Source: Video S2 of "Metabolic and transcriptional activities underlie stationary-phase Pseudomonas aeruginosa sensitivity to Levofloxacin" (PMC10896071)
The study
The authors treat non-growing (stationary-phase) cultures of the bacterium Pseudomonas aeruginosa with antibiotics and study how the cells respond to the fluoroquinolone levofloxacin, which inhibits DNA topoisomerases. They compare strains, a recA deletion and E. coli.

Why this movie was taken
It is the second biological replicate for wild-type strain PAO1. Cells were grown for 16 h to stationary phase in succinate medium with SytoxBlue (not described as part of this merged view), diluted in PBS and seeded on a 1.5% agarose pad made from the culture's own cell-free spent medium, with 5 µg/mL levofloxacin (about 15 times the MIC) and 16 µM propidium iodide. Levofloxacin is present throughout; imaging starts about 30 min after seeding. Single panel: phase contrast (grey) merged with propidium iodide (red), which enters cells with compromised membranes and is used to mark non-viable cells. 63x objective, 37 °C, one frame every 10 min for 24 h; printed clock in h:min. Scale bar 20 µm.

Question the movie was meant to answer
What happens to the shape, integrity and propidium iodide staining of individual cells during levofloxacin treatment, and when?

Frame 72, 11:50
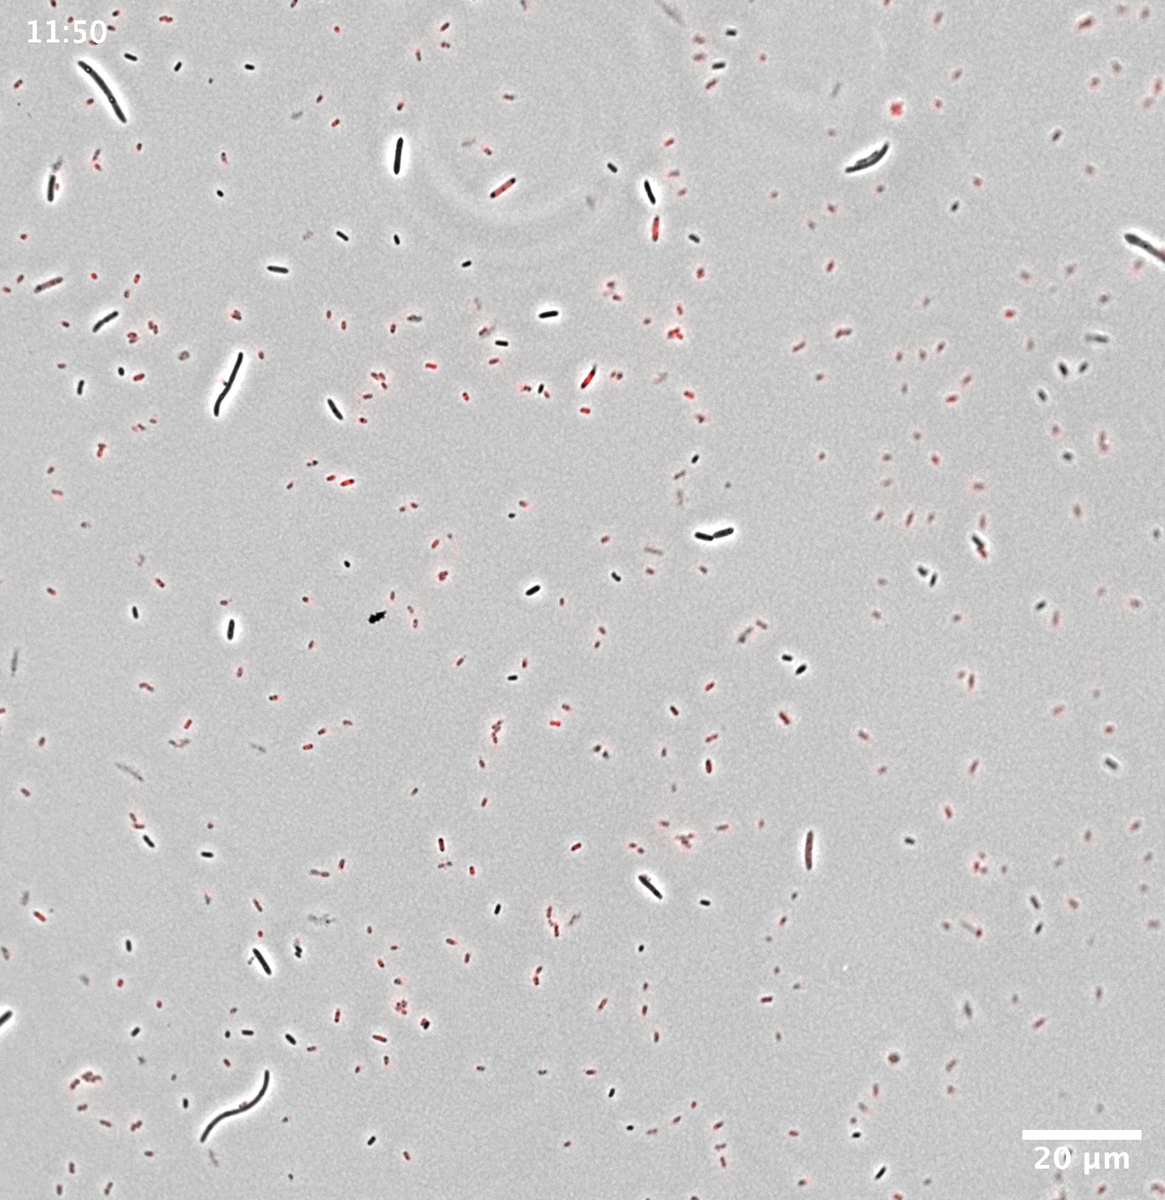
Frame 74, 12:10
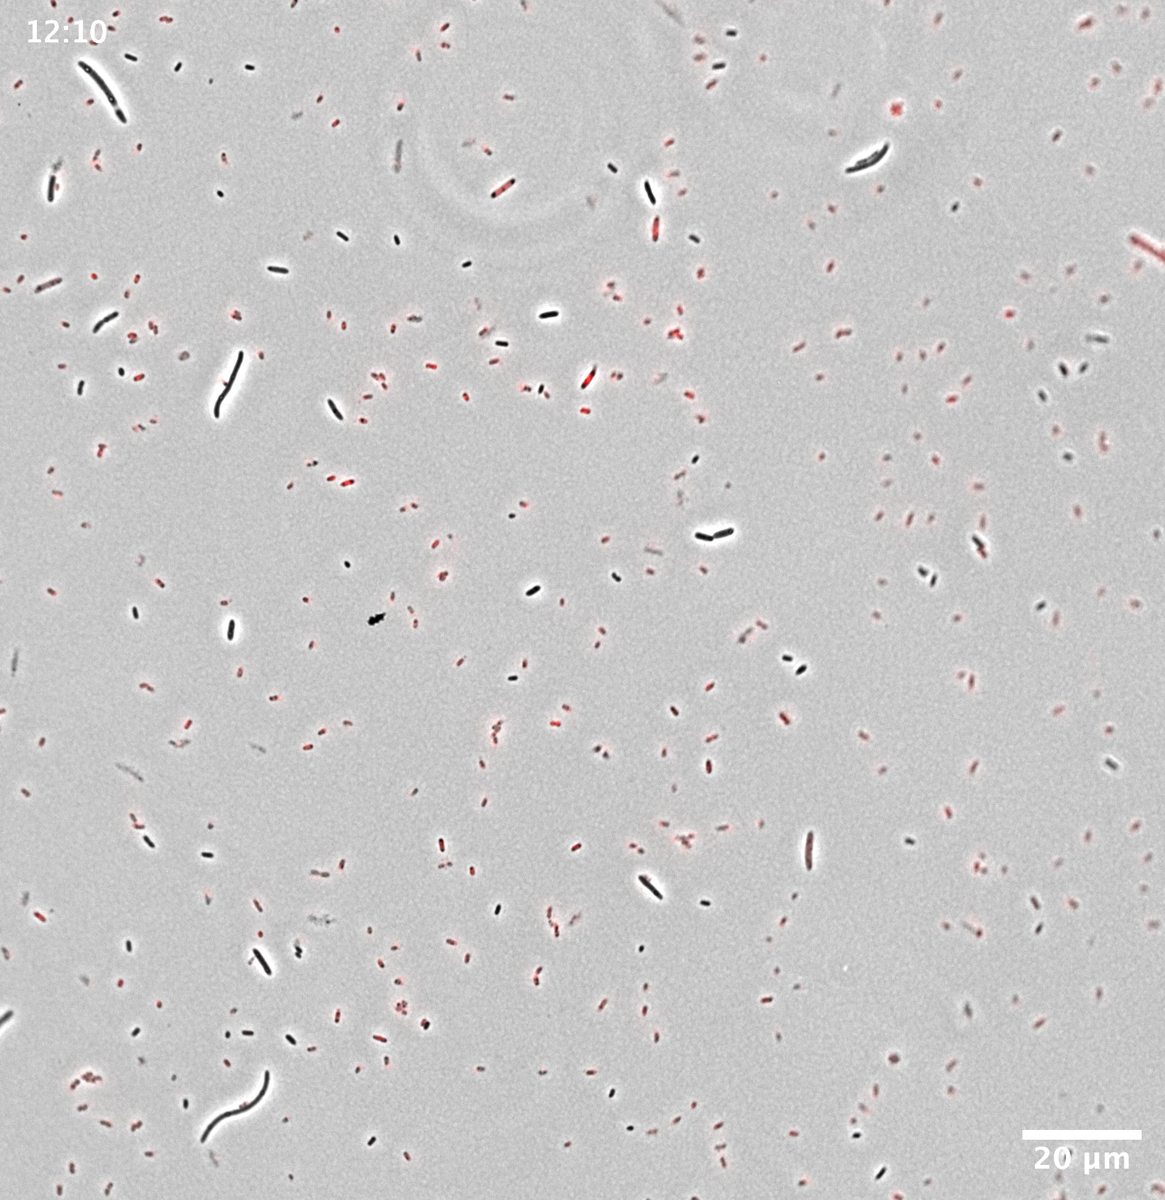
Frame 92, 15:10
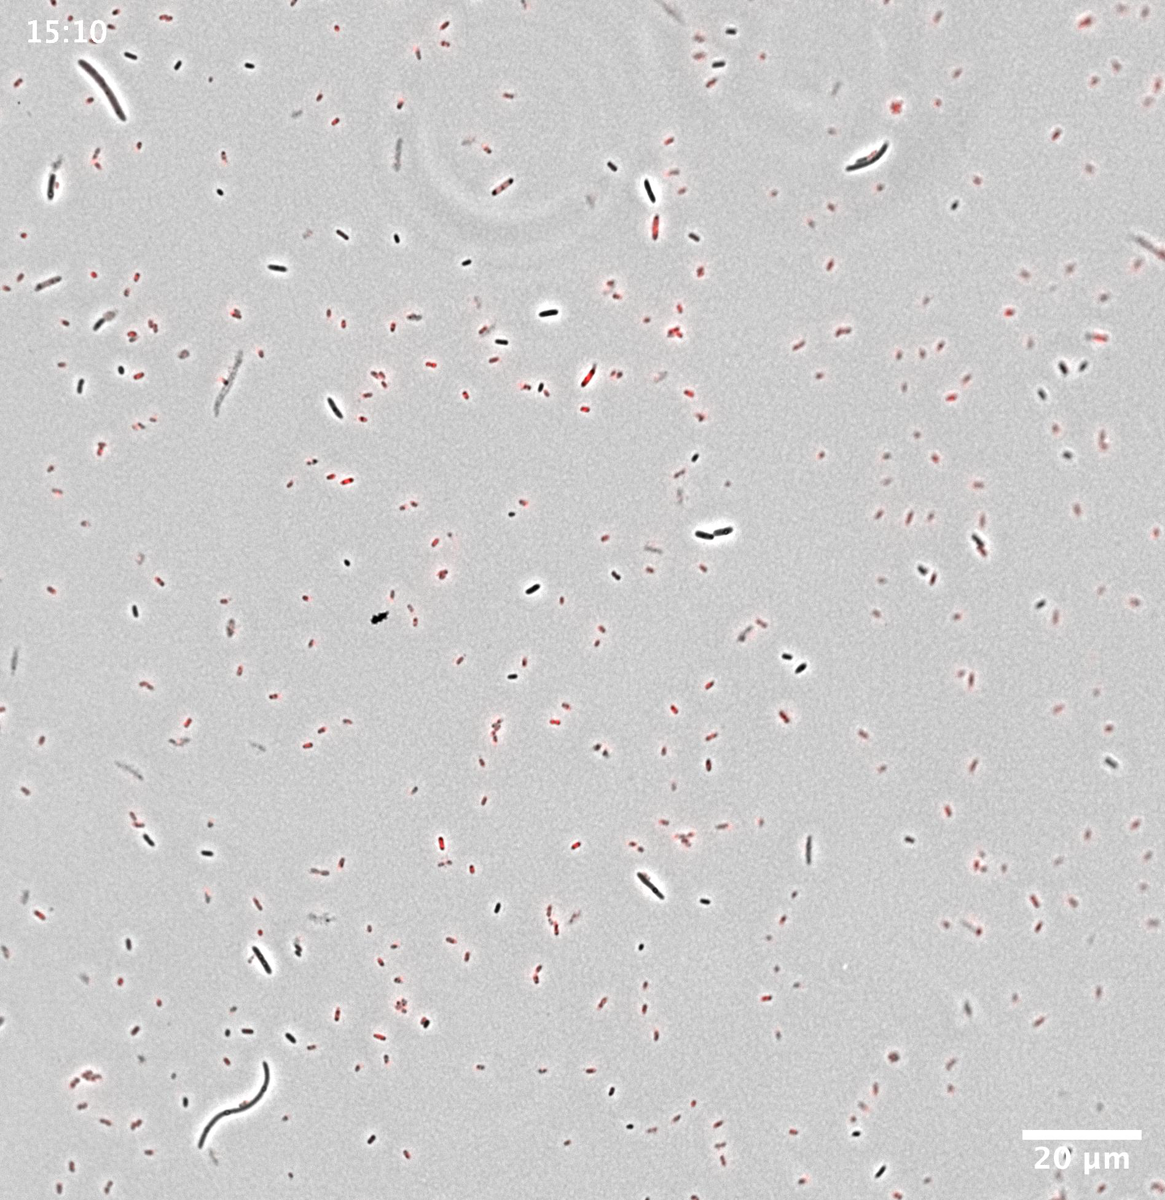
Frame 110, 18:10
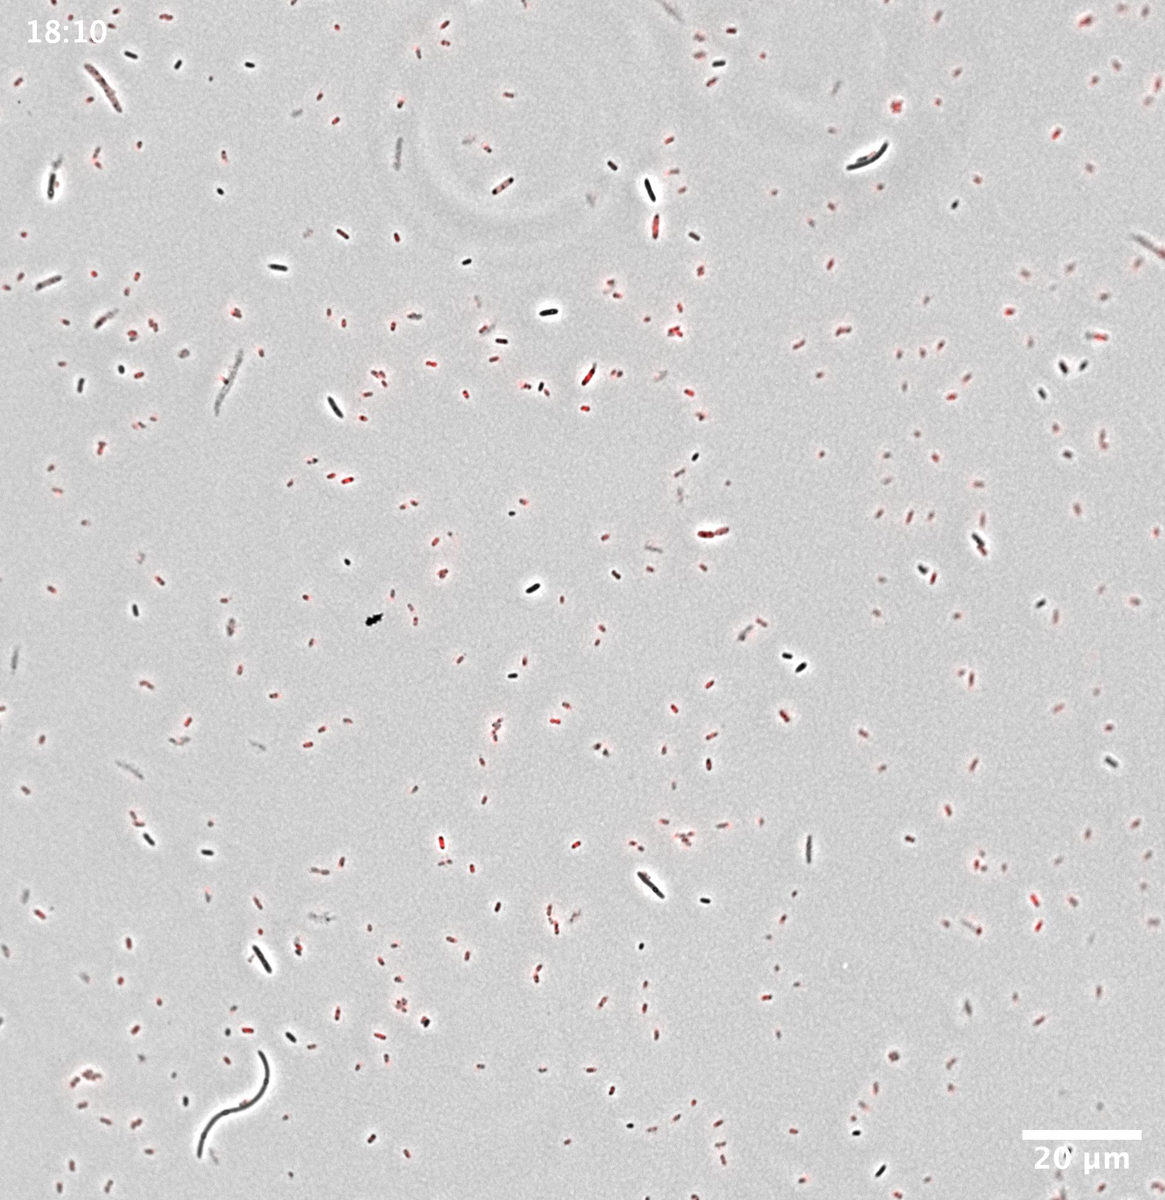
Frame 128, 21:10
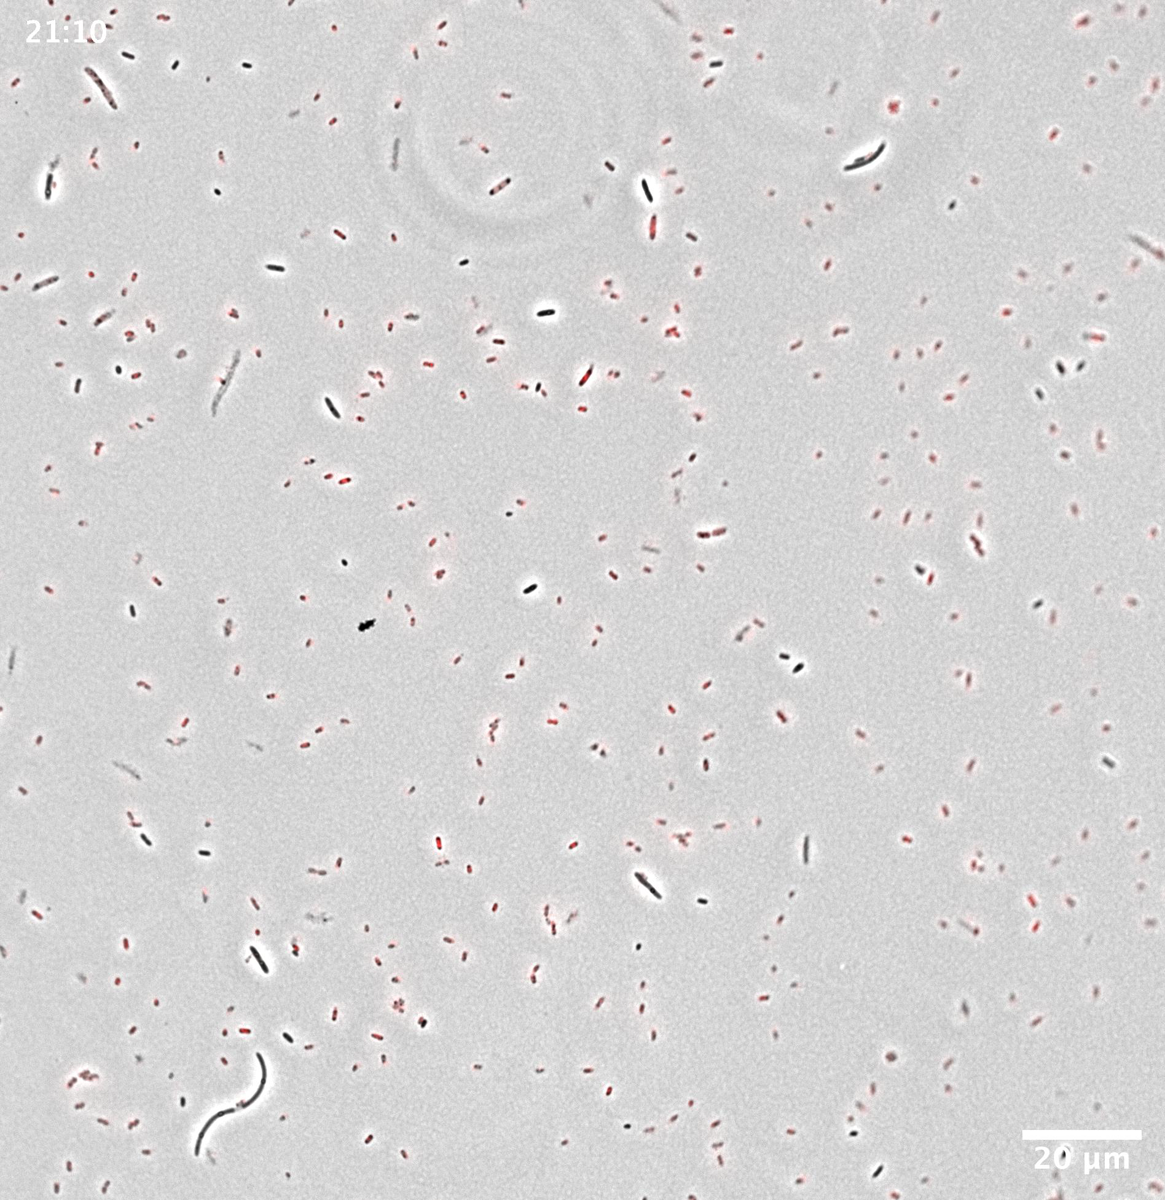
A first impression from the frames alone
A pale gap opens inside a long filament, closes, and the membrane then admits dye. Seen in two filaments. Each was dark and dye-excluding, then developed a pale break between two dark segments. The break closed, and propidium iodide entered soon after: gap 12:00-13:50 with dye from about 14:10, and gap about 21:10-21:30 with dye from about 22:00. A true septum should not vanish, so local retraction of the cytoplasm is the better reading (inference). A reversible gap that precedes permeabilization would be an early sign of envelope failure. Ciprofloxacin gives similar pale gaps in E. coli through membrane damage [PMC8055701]. There, as far as the notes record, closure was not tied to dye entry. Only two cells show it, so chance or focus could still explain the order.

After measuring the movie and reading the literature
Filament gap closing often precedes dye entry
In some long antibiotic-treated bacteria a pale gap opens between two dark blocks of cell content and later closes; in 8 of the 10 closures found, a dye marking dead cells entered about 10 to 80 minutes later, and in 5 of those 8 the two blocks turned pale at different times, as if separately sealed.

Two tests that the mechanism needs cannot be run here: there is no membrane, wall or cytoplasm label, and dye entry in matched gapless filaments was not measured. What follows is a small set of cells, not a rate.

Under levofloxacin some non-growing P. aeruginosa elongate into filaments. In two of them in this movie a pale stretch appears within one 10-min frame between two dark blocks. The envelope stands: length changes by under 2% while the gap widens to 1.35 and 1.60 um. Propidium iodide stays out. The gap then vanishes in one frame and dye follows at trace level 10 min later, clearly within 20-30 min. The first reader's description holds, frames included; drift, focus and the bright frame 73 do not explain it.

The closing does not look like recovery. In the longer filament, at frame 131 only the right half pales and loses its ring-shaped body; the left half keeps its darkness and both rings until frame 133. The first red is at the right tip. The natural reading is that one block swells into the space as it fails and the other fails later.

A detector that recovers both events, run on five other movies with visual checks, gave 11 gapped filaments in all. Ten gaps closed; 8 of 10 were followed by dye within 1-8 frames, after gaps of 30 min to 12.8 h. They include wild-type PAO1, PA14 and two recA-knockout filaments. In 5 of 8 the blocks pale at different frames. Sealing between blocks is inferred, and compatible with the reader's retraction.

Against this: one gap closed and stayed unstained until the cell ghosted 3 h later; another closed and its blocks slowly paled with no dye by the end; one stayed open and unstained for its last 7.7 h. I separated paling from non-paling closures after seeing outcomes. Paling in the first filament is slight, and closure of two S1 filaments is less clean. Many cells stain or lyse without a gap. Gap opening is therefore not a timer of death.

The source paper does not report it in the passages I read. Figure 2A apparently shows the first filament but jumps from 7 to 24 h, and scoring used six time points. Supplementary figure images were not viewed. The nearest result is condensation in ciprofloxacin-treated E. coli (PMC8055701): the same pale gaps, but dye entering during condensation. Unforced closure before dye, sometimes block by block, is what remains new.

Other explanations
1. A reversible gap, then independent permeabilization (first reader), 22%. For: 2 of 10 closures without prompt dye. Against: in most of the 8, closure coincides with block paling in the same frame, and in A and B (2 of 2 with rings) with loss of ring bodies.
2. The gap is an emptied middle compartment, 8%. Against: it starts narrow and widens in A and B. Sequential paling fits both this and the best reading.
3. Ordinary division, 3%. Against: dark material crosses the gap again.
4. Focus, drift or exposure artefact, under 2%. Against: a check, unchanged neighbours, repeats in other movies.
5. Chance order: not formally excluded. Dye came within 1-8 frames of closure in 8 of 10, after 3-77 dye-free frames. Many cells stain or lyse with no gap, so a gap is not required.

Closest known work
PMC8055701 (opened; passages, not every page): ciprofloxacin- or kanamycin-treated E. coli condense into phase-dark blocks with phase-light gaps; markers show plasmolysis; about 90% of condensed cells later lyse, judged by cytoplasm becoming phase-light. SAME: the gap, and death after it. DIFFERENT: with ciprofloxacin SYTOX Blue rises during condensation there; here PI stays out while the gap is open (up to 77 frames), though the dyes differ. Phase-light regions turning dark are described there as brief re-swelling (~10%) after imposed hypo-osmotic shock. LEFT AS NEW: unforced closure before dye entry, and block-by-block paling, in P. aeruginosa including a recA knockout.
PMC10896071 (source, opened): same cells, event not reported.
PMC12413089, PMC9927147: openings seen in search only; not opened.
Searches 25, 26, 31, 32, 35, 36, 38 found no report of closure before dye entry; they match titles and abstracts only.

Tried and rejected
A first automatic survey returned no output; the rewritten one caught both known filaments at the right frames (73/85, 128/131). It flagged closure in A, B, S1-527, S4-131, S6-565, S6-692 and S3-627; S1-684, S1-690 and the end of S1-786 were judged from images and grey values. Rejected hits: touching neighbours, clumps, S1 left edge, spheroplast or ghosting beside a live sister (S2 51,174), half-filament death without a gap (S1 240,967; S4 410,257), already-red banded cells, E. coli edge and replicate-join artefacts. The first kymograph of A had a truncated axis and was redone. In a check S6-692 f83 and f90 are misregistered and ignored; red baselines in S1-527 block 2 and S4-131 block 2 come from adjacent dead cells. The survey may miss slow openings, so no frequency is claimed.

